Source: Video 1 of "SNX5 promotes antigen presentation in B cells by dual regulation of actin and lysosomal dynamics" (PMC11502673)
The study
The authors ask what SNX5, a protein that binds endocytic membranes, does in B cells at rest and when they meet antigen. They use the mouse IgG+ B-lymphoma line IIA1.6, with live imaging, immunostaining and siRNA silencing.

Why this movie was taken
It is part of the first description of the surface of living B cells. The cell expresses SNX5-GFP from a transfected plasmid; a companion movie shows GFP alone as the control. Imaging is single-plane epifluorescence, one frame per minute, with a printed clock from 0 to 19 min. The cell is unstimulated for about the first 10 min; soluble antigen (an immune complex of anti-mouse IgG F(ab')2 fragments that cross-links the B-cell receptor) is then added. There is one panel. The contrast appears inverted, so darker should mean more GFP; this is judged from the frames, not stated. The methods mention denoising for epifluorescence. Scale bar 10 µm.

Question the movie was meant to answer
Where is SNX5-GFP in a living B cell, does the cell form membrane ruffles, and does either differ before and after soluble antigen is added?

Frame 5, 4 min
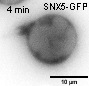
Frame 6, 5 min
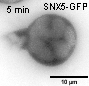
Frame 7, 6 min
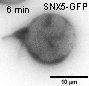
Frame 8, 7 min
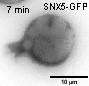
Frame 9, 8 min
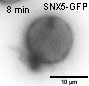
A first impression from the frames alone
One resting ruffle travels along the cortex while the upper cortical patch keeps its place. Frames: the protrusion rises on the upper flank at 4 min, opens, folds, reopens, and sits near the lower pole as a lobe at 8 min, about 9 µm along the cortex by the notes. The upper patch hardly moves, so in-plane rotation of the whole cell does not explain the travel. Established knowledge: actin assembly can propagate laterally as waves in other motile cells. Inference: a wave-like zone of assembly may sweep the surface of a B cell without antigen. It could also be a series of separate ruffles, a fold pivoting about an attached tip, or tilting.

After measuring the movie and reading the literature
Ruffling site shifts along a resting B cell
In one resting B cell the place where the membrane ruffles moved about 9 micrometres along the cell edge in four minutes without the cell turning the same way in the image plane; a faster movie of one other cell shows a smaller shift in which a new ruffle rises beside the old one rather than one ruffle gliding along.

What cannot be tested comes first. Video 1 has 1 min frames, one plane, one cell and no live actin marker, so neither a wave of actin assembly nor the identity of one ruffle across minutes can be shown. Out-of-plane tilt is not excluded.

What is seen (1 of 1 cell): before antigen, a large SNX5-GFP-rich ruffle changes position. With the round body fitted in each frame, its centre is at 161, 174, 175, 196 and 236 degrees from 4 to 8 min (left 180, bottom 270), and the remnant is at 249 at 9 min. That is about 75 degrees or 9.4 µm. The signal is many times the noise, three thresholds agree and arcs of successive frames overlap.

Rigid in-plane turning is not the reason: the upper patch drifts about 20 degrees in the opposite direction, and the interior pattern fits best with an opposite turn. Both are weak measures: the patch already varied by 14 degrees, and the correlation is 0.53. The cell centre also shifts, 8 min is blurred and the lower crescent changes.

Against a sweeping wave: ruffling was at the lower left at 0-2 min (238-252 degrees), then at 194 as a thin spike, then at 161. The whole resting path is out and back in one sector, with uneven steps and a new shape in every frame.

Video 3 gives 5 s sampling in one other resting cell. Its ruffling site shifts by about 30 degrees, 117 to 87, while the body turns by no more than 4. The root of the first ruffle stays near 113 degrees, its tip leans over and fades, and a neighbouring structure stands up at 92-100 within about 30 s. This favours relay. Against: the site first moved slightly the other way, a spike stays at 134, and the two structures nearly touch, so one swinging sheet remains possible. Carrying the mode over to Video 1 is inference. The GFP and silenced cells were not scorable.

The paper reports ruffles and their decrease with antigen; Fig 1B shows two positions, Fig 1D stops at 2:05, and circularity is plotted. I found no statement on travel. Lateral motion of protrusions is known: nearest are fibroblast dorsal ruffles circling the cell, then Dictyostelium and keratocytes; macrophage ruffles spread sideways. New is only the cell type and slow pace.

Verdict: relocation real in 2 of 2 scorable cells, wave reading not shown; new case of a known kind.

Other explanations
1. Smooth travelling actin wave carrying one continuous ruffle (about 17%). For: six positions in order, overlapping arcs. Against: out-and-back path, uneven steps, stepwise change in 1 of 1 cell at 5 s. No live actin data, so not directly tested.
2. Independent ruffles in a permissive left-flank sector that fall in order by chance (about 15%). For: 1 min sampling; sector active from 0 min; isolated spike at 3 min. Against: protrusion without a gap at 4-8 min, overlapping arcs; the P value is weak.
3. One broad sheet whose parts cross the focal plane as it folds or the cell tilts (about 15%). For: single plane, blur at 8 min, interior and crescent change, centre shifts 1.1 µm. Against: ruffle and interior shift in opposite directions. Rigid in-plane rotation would move both the same way and is excluded; out-of-plane tilt is not.
4. Processing or display artefact (about 3%). Against: signal many times the noise, three thresholds agree, no duplicate frames, Fig 1B stills agree.

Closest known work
Nearest, opened (passages read): PMC4289068, circular dorsal ruffles on fibroblasts travel laterally around the cell at 0.21 µm/s, some as spirals turning once per 5-10 min, shown by circular kymographs. Same: lateral relocation around a cell. Differs: spread adherent fibroblasts, dorsal rings, about 5 times faster, true waves.
PMC11502673 (source, opened): same cell; ruffles and SNX5 in them, no movement.
PMC3305346 (opened): Dictyostelium protrusive activity travels along the boundary; curvature waves about 35 µm/min without adhesion. Differs: migrating amoebae, over 10 times faster.
PMC3086868 (opened): travelling protrusion waves in keratocytes at high adhesion; its reference list names Döbereiner 2006, lateral membrane waves as a universal pattern of motile cells (title only seen).
PMC8355319 (opened): macrophage ruffles expand laterally along the membrane in 3D; collisions with neighbours and tidal-wave ruffles make macropinosomes. Close to the relay or folding reading, other cell type.
PMC2576169, PMC2966440 (opened): SNX5 and ruffles or macropinosomes, mainly in HEK cells; no lateral travel in passages read.
PMC5762918 (abstract only): fast cortical waves in immune cells.
What is left as new: only the cell type (a B-lymphoma line at rest) and its slow, possibly stepwise character, in 1 + 1 cells. No B-cell report came up in 10 searches; subscription literature not covered.

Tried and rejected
First polar kymograph included the scale bar (false fixed signal at 270-295 deg); masked and redone. First DIC tracking locked on to the siCtrl label at 63 deg; repeated over 74-160 deg. siSNX5-B not measurable for a similar reason. Post-antigen positions (59 deg at 13 min, about 119-129 at 14-16 min, 201 at 19 min) not claimed as travel: the ring passes under printed label and beside a neighbour. Pale round gap at the ruffle base at 7 min: one frame, could be a macropinocytic space or a fold, not pursued. A one-way sweep and a strictly fixed upper patch, both in the first reader's wording, were rejected.

